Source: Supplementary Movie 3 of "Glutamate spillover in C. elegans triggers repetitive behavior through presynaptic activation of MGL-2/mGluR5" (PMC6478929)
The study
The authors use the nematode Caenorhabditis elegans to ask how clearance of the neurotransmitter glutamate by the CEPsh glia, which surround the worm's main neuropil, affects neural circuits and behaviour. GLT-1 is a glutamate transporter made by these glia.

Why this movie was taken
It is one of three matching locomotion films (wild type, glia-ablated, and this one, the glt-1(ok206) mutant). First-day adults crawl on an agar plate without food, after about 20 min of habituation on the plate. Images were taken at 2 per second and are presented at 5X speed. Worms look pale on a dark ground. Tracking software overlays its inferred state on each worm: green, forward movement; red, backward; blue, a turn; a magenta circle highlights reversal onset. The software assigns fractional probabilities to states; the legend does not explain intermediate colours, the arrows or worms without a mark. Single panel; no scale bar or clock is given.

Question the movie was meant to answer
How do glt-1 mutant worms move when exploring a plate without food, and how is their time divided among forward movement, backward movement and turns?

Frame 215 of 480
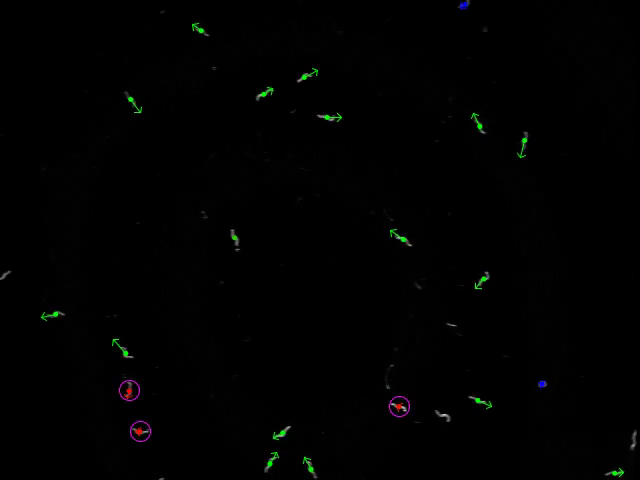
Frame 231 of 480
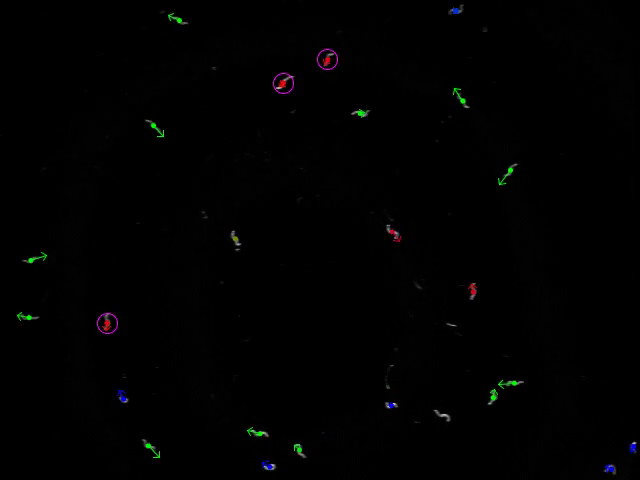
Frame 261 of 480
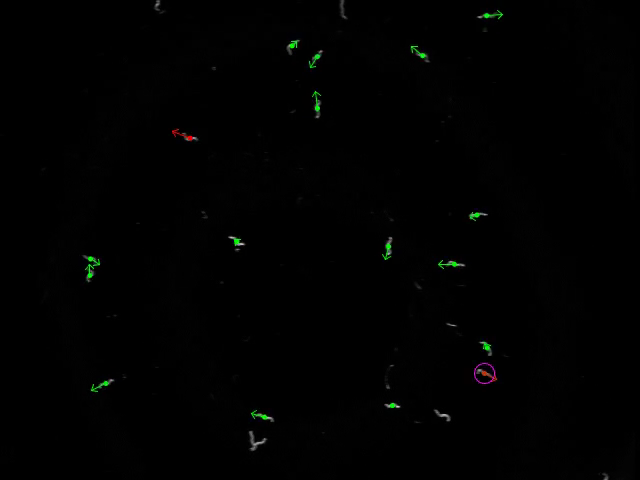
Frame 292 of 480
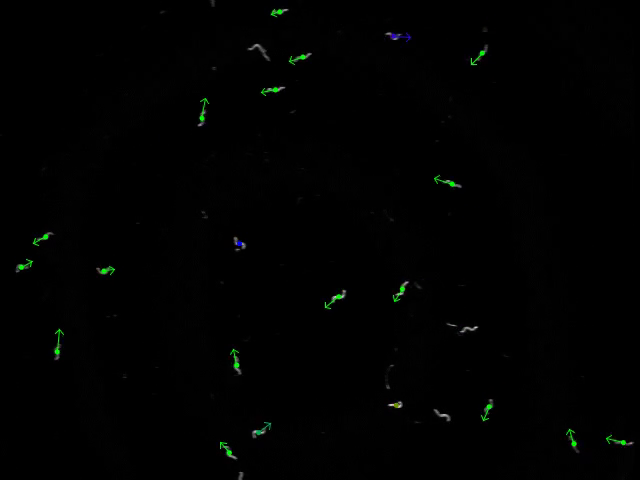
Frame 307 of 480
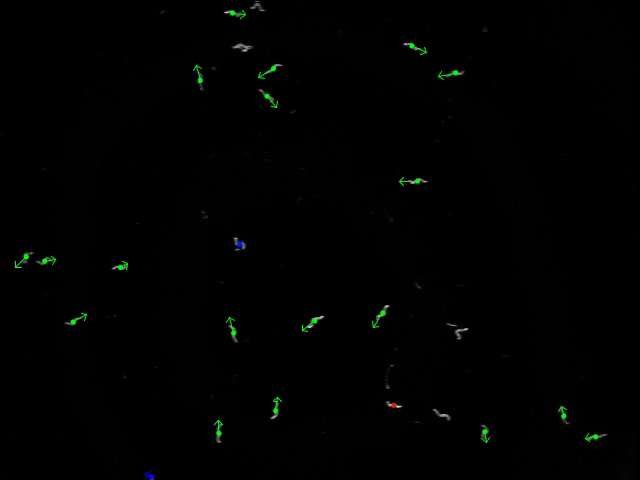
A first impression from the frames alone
Reversals are frequent and recur in the same animals, but the repeats fit a generally raised chance of reversing. Seen: several worms back, turn, run briefly and back again (231-261, 333, 372-382, 405-409, 429-446). The film carries about 107 onsets, roughly 1.5 per worm per minute, against about 0.4 in the matching wild-type film. About a quarter of onsets are followed by another within 15 s. A constant rate of 1.5 per minute alone predicts nearly a third. Inference: losing GLT-1 may raise the standing excitability of AVA or its inputs without a reversal-triggered after-effect. Repetitive-looking behaviour could then arise without any memory of the last reversal. Single plates and frequent contacts limit the comparison.

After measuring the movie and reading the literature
Mutant worms reverse more; memory undecided here
Worms lacking the glial glutamate transporter GLT-1 back up about four times as often as normal worms in one film of each, and this short film fits a simply raised rate but is too small to rule out the authors' published after-effect, in which one reversal makes another more likely over the next half-minute.

Worms lacking the glial glutamate transporter GLT-1 reverse often in this film: 117 marked onsets in 79 worm-minutes, 1.47 per worm per minute, against 0.36 (18 onsets) in the wild-type film and 1.61 (109) in the glia-ablated film. The reader's count was a little low but the rates hold. Contacts, the few resident worms and a jolt to the plate do not explain the increase.

The same animals do reverse repeatedly: 65 same-track intervals, 25 of 117 onsets followed within 15 s. Not every example stands. The rings at 405 and 409 are one halted worm marked twice, and the onsets at 372-379 belong to four different tracks.

The reader argued that repeats are fewer than a constant rate predicts. That comparison left out the roughly 5 s in which a backing or turning worm cannot start again, and tracks that end early. Corrected, a constant rate predicts 22-25 repeats within 15 s and 25 are seen. A per-track permutation with double marks merged finds no significant excess by 15, 25 or 30 s (46 against 43.1 by 30 s, p=0.20), and the authors' own model gives a repetitive index of 0.02, interval -1.1 to 1.1. So a raised constant rate with dead time suffices for this film, and so low an index would be unusual (2-3%) if the published mean applied to it.

That does not show that the after-effect is absent. The permutation would detect the published effect only 38-52% of the time, and a published glt-1 film also falls below zero. The glia-ablated film does show an excess by 30 s (54 against 47, p=0.01). The paper tests the constant-rate idea over nine films, rejects it for glt-1 but not wild type, and repeats the index in larger sets. It also supplies the glial rescue, AVA imaging and MGL-2 removal that the reader proposed.

One caution remains. Pooling animals with different fixed rates can imitate memory, as a simulation shows. I saw no explicit control for this in the passages read, though per-track counts here show no such spread in 58 tracks.

Seen: the rate and the repeats. Untested here: any change in AVA excitability, and the cause. The raised rate is already published; the no-after-effect inference is undecided in this film and contradicted by the larger published set.

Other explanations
1. Constant raised rate plus dead time, no after-effect (the reader's): about 25%. It is sufficient for this film. Against: nine pooled films reject a single exponential, p<1e-15; the mgl-2 and egl-30 data change repetition; glia-ablated excess by 30 s, p=0.01.
2. Animals with different fixed rates (frailty), mimicking memory in pooled fits: about 10%. A simulated frailty variance of 0.4 gave apparent index 0.46 with no memory. Against, in this film: per-track counts show no excess spread (58 tracks, chi2 63 vs 58, p=0.29; glia-ablated 32 tracks, p=0.44). Short tracks limit this test, and it says nothing about the paper's other films.
3. Contact: minor; far from neighbours the rate is still 1.41 vs 0.33.
4. Double calling by the software: 3 of 117 onsets.

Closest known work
PMC6478929 (opened; nearest): same mutant, assay and question; reports the raised rate and rejects a constant rate, opposite to the reader's inference. Left as new: nothing on the rate; only that this single excerpt, tested per track, shows no significant excess. PMC1181819 (passages read): lin-12 Notch changes raise spontaneous reversals; different gene, no interval test in the passages read. PMC6944407 (abstract only): rig-3 mutants reverse more through GLR-1 in AVA; different gene. PMC8570696 (abstract only): RIM stabilises forward runs and reversals; no glt-1. PMC3699835 (abstract only): non-Poisson wakefulness epochs; different behaviour.

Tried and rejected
The first dot detector counted arrowheads as worms (25 per frame); replaced after overlay. Plate jolt, contact, stationary animals and unequal animals were each tested and found insufficient. The first spread test failed (nan), redone; a check was a syntax error. Fitting only after 5 s forward raised the index to 0.63 here and 1.43 in the glia-ablated film, likelihood ratios 0.64 and 3.69, not decisive. Within-track windows of 8-12 s (16 vs 10.3, p=0.04) and 20-30 s (18 vs 12.5, p=0.06) looked raised here, and 16-30 s (34 vs 21.8, p=0.004) in the glia-ablated film, but were chosen post hoc among several and 8-12 s did not repeat there (9 vs 10.3). Track identity after collisions was not checked by eye throughout; breaking tracks at collisions left the fit unchanged. Red runs exceed rings (130 vs 117), so the ring count is the software's stricter call.

